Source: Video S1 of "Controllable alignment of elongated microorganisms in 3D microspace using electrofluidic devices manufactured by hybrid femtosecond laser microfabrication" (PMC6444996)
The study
The authors use a femtosecond laser and metal plating to build electrodes inside closed glass microchannels. They film Euglena gracilis, an elongated, flagellated single-celled swimmer, in these channels with and without an alternating electric field, to test what the field does to the cells' orientation and swimming.

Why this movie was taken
It is the field-off control for the simplest device, a straight channel 0.1 mm high with two flat electrodes facing each other on its floor, 0.5 mm apart. No voltage is applied. Live, unlabelled wild-type cells (strain Z, NIES-47) in culture medium are seen from above by light microscopy with a colour camera at room temperature. There is one panel: the black areas on the left and right are the electrodes, and the pale strip between them is the gap where cells are seen. There are no fluorescent markers. No clock or scale bar is printed, and the frame interval is not stated; the electrode gap gives an approximate scale.

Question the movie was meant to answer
How do the cells move, and in which directions do they point and swim, between the electrodes when no electric field is applied?

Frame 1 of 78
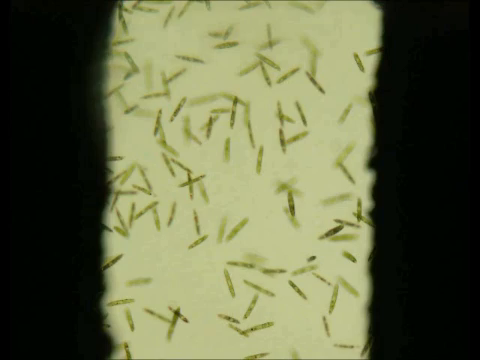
Each *Euglena gracilis* cell here is a single-celled alga packed with chloroplasts, whose pigments, together with refraction by its storage granules, make it visible without a label. From other work, one emergent flagellum at the front pulls the cell forward while the body rolls about its long axis. The eyespot and the photoreceptor beside the flagellar base let the cell steer by light, and a pellicle of sliding protein strips over microtubules holds the spindle shape or lets it bend and round up. An alternating field could turn such long bodies by polarizing them, so this field-off control asks which way they point and swim on their own.

The population looks healthy and in its swimming form: nearly all cells are slender spindles, about 50 µm long judged by the electrode gap, and very few are short, either contracted or tilted on end. Their long axes point across, along and obliquely to the gap, with neighbours crossing at many angles, so no common alignment is evident. Sharp and blurred cells overlap, showing that they occupy different depths of the 0.1 mm channel and can pass over one another. They are spread across the gap and up to both electrode edges. One still cannot show swimming, nor reliably which end leads.

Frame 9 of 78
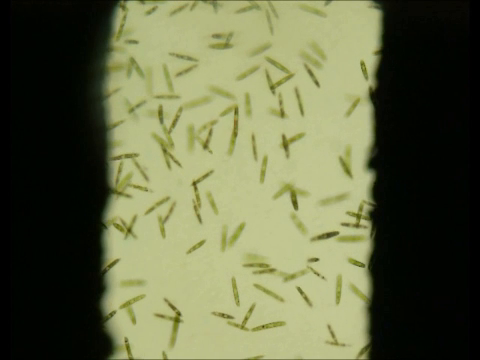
The cells are swimming, each on its own heading: over this interval most slide lengthwise along their own axes, typically by a fifth to half a body length (about 10–25 µm). Directions are mixed. In the lower half, two nearly parallel neighbours lying across the gap pass in opposite directions, while others move along or obliquely to it. Flow alone would carry both neighbours the same way, so the cells propel themselves, probably by the front flagellum, which is not resolved here.

A weak common drift adds to this. Cells pointing along the gap also slip sideways toward the right electrode, by about 5 µm, whichever way they swim, while the electrode edges stay still. The medium is probably creeping that way, helping rightward swimmers and slowing leftward ones.

A dark cell near one electrode swings about 15–20° while advancing, so heading changes occur without a field. A few cells, including a short one, barely move in plane; that cell may be contracted or pointing up or down. Crossing cells separate and keep their spindle shape, suggesting different depths. One emerges into the gap from over an electrode edge, so the edges do not confine them.

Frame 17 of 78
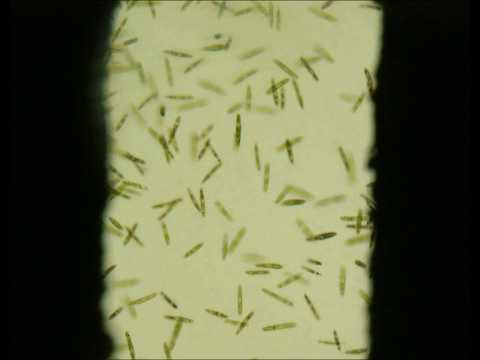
Without a field, the cells can reorient sharply on their own as well as swim straight. To the right of mid-gap, one dark cell pivots steadily from lying nearly along the gap to lying across it, about 75–80°, while its centre barely moves. Of two blurred cells overlapping its end, one keeps its heading and the other swings only about 15–20°. A rotating current would turn all three together, so most of the turn belongs to that cell. Probably its flagellum changed its beat to push sideways; the trigger is unknown. In other work, *E. gracilis* flagella switch between a forward-swimming beat and a sideways-turning beat, in part spontaneously [PMC11588070].

Other cells turn out of the plane. A cell left of mid-gap shortens from about 37 to 20 µm, becoming a dark, compact oval without clearly widening, and another near the far end becomes almost a dot. Contraction at constant volume should fatten the body, so tilting toward or away from the viewer fits better, and supports the tilt explanation for at least some short cells.

Most others glide on along their axes by roughly 10–20 µm in mixed directions. Two cells lying along the gap slide over each other and overlap, without visible deflection, probably at different depths.

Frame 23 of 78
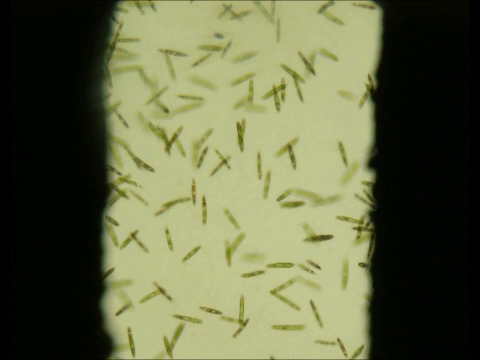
The cells keep mixing straight swimming with individual turns, and no shared heading develops. Left of mid-gap, two neighbours slide past each other in opposite directions along the gap, each covering about 15 µm, and one swings roughly 20° to lie nearly parallel to its neighbour. The slow drift toward the right electrode cannot explain this, so both are propelling themselves.

The dark, compact cell nearer the left electrode tips through a nearly end-on pose. It first shrinks to a spot about 14 µm long, then over about four frames lengthens again on a new, oblique heading, 40–50° from its old one, with one sharp, dark end and a fainter remainder at another depth. Its width stays near 9–10 µm throughout. Shortening and lengthening without fattening, with a new heading in between, fits a steering turn out of the plane better than contraction. The cell near the far end also looks nearly round, about 12 µm across, before becoming slightly oval.

Close to the opposite electrode, a blurred cell turns about 40–50° while its sharper neighbour keeps its heading, and a short cell drifts into the electrode edge. Turning is thus not synchronized, as expected if each cell steers with its own flagellum.

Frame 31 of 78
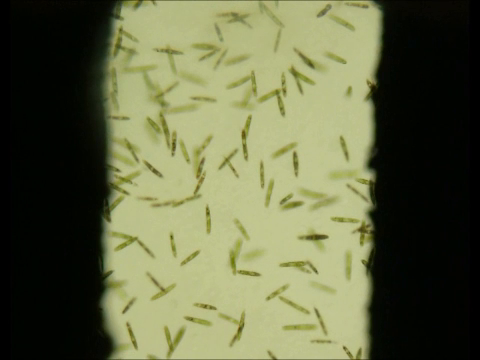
The cells keep swimming along independent headings, and some tip back into the plane while others tip out. The cell at the far end that had shrunk almost to a dot now lies as a slender spindle along the gap; most of this change comes late and within a few frames. Such a quick return without obvious bulging favours tilting over contraction, though low resolution cannot exclude shape change. Conversely, a blurred cell near the right electrode shortens to a small body, probably pitching steeply.

Left of mid-gap, two overlapping cells slide apart in opposite directions across the gap until almost end to end, while neighbours turn independently: one swings about 30–40° to lie across the gap, another about 25°. The resulting chain-like arc is probably a chance arrangement, since its members arrive with different motions. Near the right electrode, the blurred cell noted earlier turns further, by roughly 50°, to lie across the gap. Many others still point along or oblique to it, so no common alignment has emerged.

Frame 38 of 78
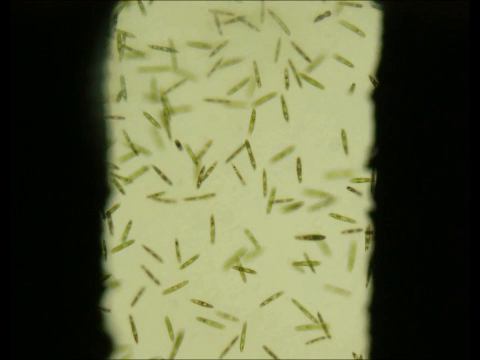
The cells continue to steer one by one, and a turn can combine yaw within the plane with pitch out of it. Left of mid-gap, a dark cell lying along the gap swings obliquely by roughly 60° while its outline shortens from about 47 to 30 µm. In the last frame it is a compact oval of about 20 µm, no wider than before, and already pointing partway back toward its first heading. Shortening that accompanies the turn suggests its axis tips steeply toward or away from the viewer. The abrupt last step falls on a refresh of the compressed video, so its speed is uncertain, and rapid contraction cannot be excluded. Probably a changed flagellar beat drives the whole turn; the trigger is unknown.

Nearer the left electrode, another cell turns steadily by about 75°, from across the gap to nearly along it, while the cell beside it keeps its heading. Such independent turns keep orientations mixed.

Other cells glide straight: two in the far half advance about 25–30 µm toward the right electrode, helped by the slow drift, while a blurred cell near that electrode, lying across the gap, makes only a few micrometres the other way against it. The chain-like arc breaks apart as its members separate and one pivots, supporting a chance arrangement rather than attachment.

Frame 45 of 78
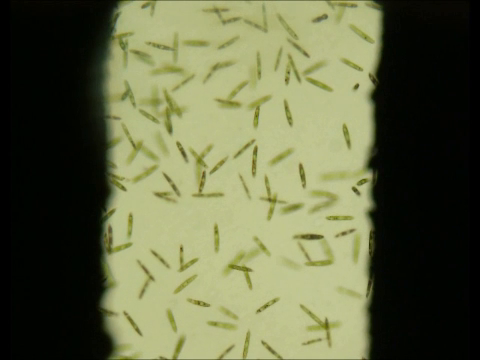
The cells keep swimming on separate headings, and the cell that had shortened to a dark oval left of mid-gap now tips back into the plane. It lengthens steadily from about 20 to 45 µm, mostly in the first half of the interval, without clearly thinning. A contracted body re-extending at constant volume should slim as it lengthens, so this strengthens the tilt explanation. Its excursion was brief, and probably part of a three-dimensional steering turn.

Near the right electrode, the opposite happens: a short dark cell foreshortens further, and a neighbour that lay across the gap shortens as it swings obliquely, probably combining pitch and yaw.

Elsewhere, straight swimming dominates. Two crossed cells in the lower right slide apart, one moving about 20 µm along the gap and the other across it. One member of a V-shaped pair left of mid-gap glides away while its partner barely moves, again suggesting overlap rather than attachment. Axes remain mixed, with no field-like alignment.

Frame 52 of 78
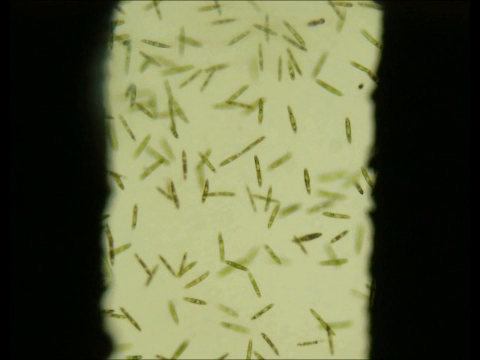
The cells are still steering independently, and some turns now resolve into straight swimming poses. The dark cell left of mid-gap that had been tipping back into the plane, probably the same individual, lengthens further from about 42 to 53 µm while swinging roughly 20–25° to lie along the gap. Most of this comes early; afterwards it holds that heading, as expected if a three-dimensional turn ends and forward swimming resumes.

Pitching also continues near the right electrode. The short dark cell in the far half shrinks almost to a dot, whereas the neighbour that had shortened while swinging now lengthens again as it turns more along the gap. Such reversibility favours tilting over lasting contraction.

Just left of mid-gap, two cells on nearly the same oblique line travel the same way, but the follower covers about 25 µm to the leader's 15 µm, bringing them end to end. Speed therefore differs between individuals, and the alignment is probably coincidental. A blurred cell in the right half turns about 35°, so axes remain mixed.

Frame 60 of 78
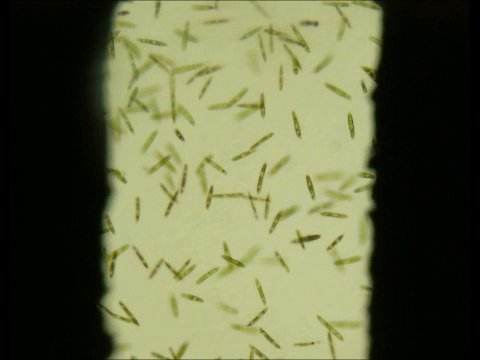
The cells keep swimming on separate headings, and the cell near the right electrode that had shrunk almost to a dot now lengthens to a short body of about 20 µm, mostly late in the interval. This partial recovery supports a steep pitch that is now easing. Further along the same electrode, a short dark cell makes the sharpest turn of the interval: its dark end swings steadily through about 90–100°, first shortening and then lengthening on its new heading. Its neighbour shortens too, then turns to lie nearly across the gap. Both turns again combine yaw and pitch, as expected of steering in three dimensions.

Near mid-gap, the end-to-end pair keeps moving the same way, but the follower still gains on the leader and their shared line breaks into a kink with overlapping tips. That supports chance alignment over attachment. Below them, two cells lying across the gap glide toward each other until their ends meet or overlap.

Nearby, two dark cells yaw gradually, by roughly 20–30° and 35–40°, probably through each cell's own flagellar steering. Axes remain mixed across the gap, so no field-like alignment has developed.

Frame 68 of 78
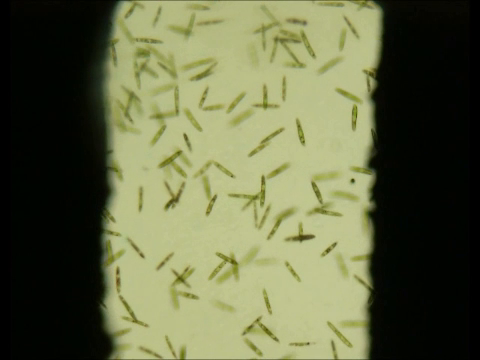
The cells keep swimming on separate headings, and one near the right electrode gives the clearest sign yet of steep pitching. It shrinks from a blurred spindle to a dark, round spot about 8–10 µm across, no wider than a swimming body. A cell rounding up at constant volume should become a much broader sphere, so an end-on view fits better, with light passing through the body's full pigmented length.

Left of mid-gap, a short dark cell shortens slightly, then lengthens from about 22 to 33 µm, probably tipping back. It also looks a little thinner, so re-extension cannot be excluded there.

The end-to-end pair still travels together, but the follower covers about 30 µm to the leader's 23 µm and now partly overlaps it side by side. Further toward the far end, a Y-shaped group and a kinked pair come apart, again arguing against attachment. Near mid-gap, one cell advances across the gap while another swims along it, so no common axis appears.

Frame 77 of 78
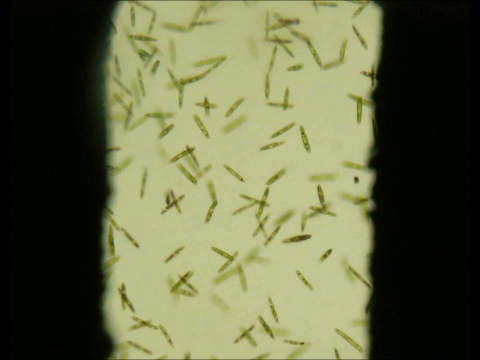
With no field, the cells end the film as they began, each swimming and steering on its own. Above mid-gap, two cells lying along the gap glide about 20 µm in opposite directions, while a third moves about 25 µm across the gap from one to the other. One flow could not produce all three motions.

In a cluster nearer the left electrode, a short, dark cell pivots steadily by more than 90° until it lies along the gap, staying compact. It is probably turning while steeply pitched, its flagellum swinging the body around, though contraction remains possible. The shortened cell that was tipping back lengthens further, to about 45 µm, and glides beneath or above a neighbour, joining forward swimming again. The end-on cell near the right electrode becomes slightly oval, suggesting its tilt is just beginning to ease.

The pair that travelled together now diverges by roughly 20°, confirming it was not attached. Axes remain mixed, giving no sign that the unpowered electrodes impose an orientation.

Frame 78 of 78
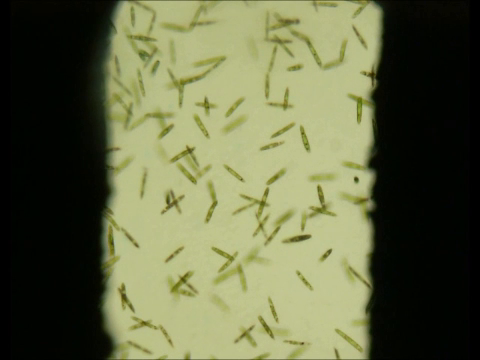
No cell visibly moves, turns or tilts in this last step: the fast gliders, the crossed pairs and the end-on cell near the right electrode all keep the same position and pose. The faster cells had been covering roughly 2–3 µm per frame, and independently swimming cells would hardly all halt at once. The step from frame 53 to 54 was equally still and swimming then went on, so this is almost certainly a repeated frame rather than a stop in swimming.

The control's answer therefore rests on the earlier frames. Without a field, the cells remain mostly slender swimmers, glide along their own axes in mixed directions, and change heading individually by yawing and, probably, pitching out of the plane. A slow sideways drift toward the right electrode, roughly 0.7 µm per frame, carried cells of every heading without turning them into line. Their axes still lie across, along and obliquely to the gap, so neither the channel, nor the drift, nor the unpowered electrodes impose an evident common orientation. The flagellar steering inferred here remains unresolved, and what triggers each turn is unknown.

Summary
*Euglena gracilis* cells swim singly, probably each pulled by its unresolved front flagellum; pigments and refraction make the bodies visible. At frame 1, mostly slender spindles, about 50 µm long, already point across, along and obliquely to the gap at several depths. By frame 9 they glide along their own axes in mixed directions, often with close neighbours passing in opposite directions, which flow alone would not produce. A slow common drift toward the right electrode, about 0.7 µm per frame, is added to a typical swimming speed of about 1.7 µm per frame. From frame 9 to 17 one cell pivots about 75–80° almost on the spot, and later turns, through frame 77, are likewise unsynchronized. Some cells also shorten and lengthen again, probably pitching out of the plane: one nearer the left electrode passes almost end-on at frame 18, one left of mid-gap shortens by frame 38 and recovers by frame 52, and one near the right electrode appears end-on by frame 68. Overlapping groups form and separate through frame 77, without evident attachment. Frames 54 and 78 repeat the frame before them. Times are frame numbers because the interval is unstated.

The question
With no field, the cells swim lengthwise, mostly straight over short intervals, and reorient individually. They show no evident shared axis: opposite and crossing motion appears in frames 1–9, 17–23 and 68–77, and an image-based alignment index (0 for random, 1 for perfectly parallel) stays at 0.05–0.13 throughout. The same measure reaches about 0.7 in the paper's field-on movie, where the bodies lie across the gap, and falls once the field is removed. So neither the channel nor the unpowered electrodes visibly align the population. Travel as seen in the channel is slightly biased toward the right electrode, but once the drift is subtracted about as many tracked movements go toward one electrode as the other. A weak bias still needs every cell tracked, speed needs the frame interval, and vertical movement is hidden.

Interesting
First, cells of all headings are carried sideways together. Those pointing along the gap shift toward the right electrode in 96% of tracked steps, whichever way they swim, while the electrode edges stay still. This is probably slow flow of the medium; sinking across a slightly tilted chamber would look the same. I am confident of the drift, not of its cause. It means apparent speeds mislead: an unusually dark, broad cell creeping leftward at about 0.7 µm per frame (frames 31–73) is swimming at an ordinary 1.4 relative to the drift. Passive beads or killed cells in the same channel would separate flow from swimming.

Second, short cells lengthen again without clear thinning (frames 38–52), and some look end-on without broadening (frames 18 and 68). This probably means pitching during three-dimensional steering. In a larger relative, *Euglena fusca*, rounding up shortens the body by about 37% and doubles its radius [PMC6283989], a broadening not seen here. I am fairly confident, but contraction remains possible for some. Simultaneous side-view or holographic imaging would separate them.

Third, one short cell near the far end in the right half, about 37 µm long, carries a dark knob at its trailing end from frame 27 to 77 while swimming steadily toward the left electrode. A travelling wave of body contraction would not stay fixed for 50 frames, so it may be a lasting swelling, or a second cell overlapping it end-on. My confidence is low, from one cell. Higher magnification with a membrane stain would test this.

